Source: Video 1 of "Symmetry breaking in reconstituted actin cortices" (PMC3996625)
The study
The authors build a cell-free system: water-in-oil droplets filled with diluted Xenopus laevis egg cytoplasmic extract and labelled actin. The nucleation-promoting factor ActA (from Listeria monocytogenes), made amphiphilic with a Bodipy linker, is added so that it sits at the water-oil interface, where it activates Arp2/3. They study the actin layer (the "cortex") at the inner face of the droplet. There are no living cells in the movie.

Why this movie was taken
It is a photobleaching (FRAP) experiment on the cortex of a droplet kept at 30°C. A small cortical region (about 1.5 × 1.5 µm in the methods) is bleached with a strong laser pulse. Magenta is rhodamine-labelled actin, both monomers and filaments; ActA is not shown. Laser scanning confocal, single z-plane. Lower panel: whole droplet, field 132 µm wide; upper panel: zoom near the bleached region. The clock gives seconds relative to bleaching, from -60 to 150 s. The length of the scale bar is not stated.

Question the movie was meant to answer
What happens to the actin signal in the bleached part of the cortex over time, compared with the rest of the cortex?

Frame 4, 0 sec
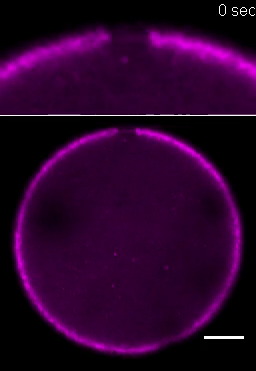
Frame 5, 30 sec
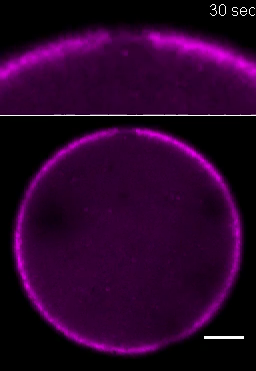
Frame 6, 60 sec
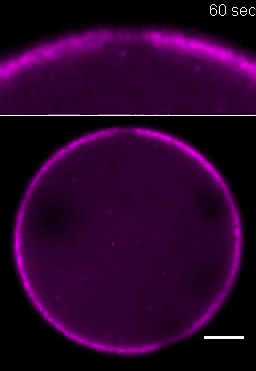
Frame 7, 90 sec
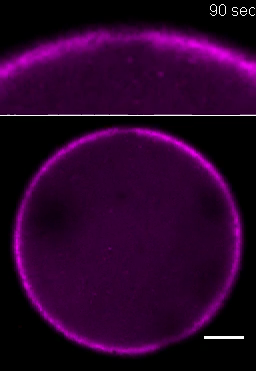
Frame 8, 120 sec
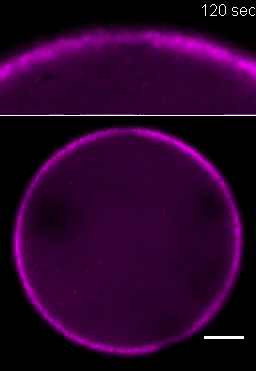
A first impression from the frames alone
Cortical recovery levels off near 55%, suggesting fast- and slow-exchanging actin populations in one shell. Seen: the bleached band rises from about 30% to about 49% of its earlier signal by 60 s, then flattens near 55% at 120-150 s and stays dimmer than its flanks. The pool 8-10 µm beneath the gap is nearly normal by 30 s, so monomer arrival is unlikely to be the limit. Inference: one population turns over with a half-time of roughly 40 s, and another exchanges much more slowly. The second could be older, bundled, crosslinked or tropomyosin-protected filaments. The pulse could also have locked some filaments by photodamage. Removal of about 15-20% of local soluble fluorescence cannot explain the shortfall, because that pool recovers.

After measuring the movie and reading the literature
Bleached actin shell refills only about halfway
After a laser erases the glow of a patch of an artificial actin shell, only about half of it returns in two and a half minutes; the authors already reported this and suspected laser damage, and this one movie shows neither a firm plateau nor two kinds of actin.

The tests that would decide the cause (pulse-power series, double bleach, longer record) are not in these movies, so the cause stays open. What can be counted is one patch at 30°C and one at 20°C.

An actin shell at steady state should replace bleached subunits with bright ones. In this droplet the patch lost about 90% of its shell signal and was back to only 0.48 of far cortex at 150 s. None of 123 overlapping control stretches was that low, so the deficit is real. Soluble actin 9-11 µm below dipped to 0.87, reached 0.96-0.98 by 30-60 s and then sat at 0.91-0.94, so supply is not a likely limit. The patch filled alike at its edges and centre, which points to local exchange rather than lateral inflow.

The plateau is the weak part. All frames together give 0.61 with a half-time of 69 s, but the noise range is 0.49-0.97, and without the 150 s frame the fit runs to 0.99. Levelling off depends on one frame, the 40 s half-time is not constrained, and one population cannot be told from two.

In the 20°C movie recovery is also incomplete, but reached 0.75 and was still rising. That partly reflects a reference that fell 22%; uncorrected, it reached 0.59 with a fitted plateau of 0.72. It was also bleached less deeply, and temperature and cap state differ, so it is a weak comparison.

The paper already reports the observation. The Figure 1-figure supplement 2 legend says cortices usually return to about 50%, apparently from photodamage, with a single-exponential half-time of 81 ± 18 s, N=18. Its plot reaches about 0.95, probably through rescaling (inference). Photodamage is the authors' inference too. Partly bleached shoulders that failed to refill in Video 1 fit it, but lie within noise, and one shoulder in Video 3 refilled fully. Interface ActA recovers in another droplet.

I put photodamage with a short record at about 50%, unfinished single-rate recovery at 25%, and slow filaments at 15%. In dendritic spines, two F-actin classes were resolved by fluctuation spectroscopy, and the authors there say FRAP does not resolve them.

A side hint, that the interface side refills first, appears in both movies at 60 s but fades or becomes uncertain later, and surface-first refilling is known on beads. The half-recovery is sound and already in print; the two-population reading is untested.

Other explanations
(1) Recovery merely unfinished at one slow rate: about 25%. For: without the last frame the fitted plateau is 0.99; Video 3 fits a plateau near or above 1 after correction. Against: with all frames only 4% of noise draws reach 0.95, and the half-time needed (149-171 s) is about twice the authors' mean.
(2) A slow-exchanging filament population (reader): about 15%. For: it predicts a half-level plateau. Against: six points cannot separate one phase from two; the paper's recovery averaged over droplets fits one exponential; shoulders in Video 1 do not rise.
(3) Loss of fluorescent actin or acquisition bleaching as the main cause: about 5%. Far cortex falls 8% and flanks 15-20%, yet the corrected deficit is ~50%.
(4) Focus drift or shell thinning: about 5%, a minor contributor.

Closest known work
PMC3996625 (source, opened): same movie, same half-recovery, photodamage named. Nothing is left as new in the observation; only the two-population idea is absent, and it is untested.
PMC7148320 (opened at FRAP passages): actin networks on beads; single exponential at higher cofilin, too slow to fit at low cofilin, refilling from the nucleating surface. Same: synthetic network fed from a surface. Differs: beads rather than droplets; slowing attributed to monomer depletion.
PMC4447372 (opened): dendritic spines; FRAP plateau 0.774 at 110 s, and two mobile F-actin classes resolved by 2P-FCS. It says FRAP does not resolve such classes, which counts against inferring them here.
PMC10152149 (opened at FRAP passages): FRAP used there to test that wells are closed.
PMC7173961 (opened): no matching passage.

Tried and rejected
Two-phase fitting was not attempted: six points do not fix even one plateau. Checked: saturation, drift, acquisition bleaching through far and flank references, lumen contribution and depletion, radial shifts, control-sector noise, leave-one-out, edge v. centre and shoulders. None removes the shortfall; leave-one-out removes the plateau. An apparent persistent 20% lumen deficit at 5.7-10.3 µm is mostly nearer the shell. My earlier statements that plateaus to 0.8 fit 'nearly as well' and that the two movies were 'bleached similarly' are replaced by a check. Searches gave no direct precedent for light-induced actin breakage or for cortical two-population FRAP.

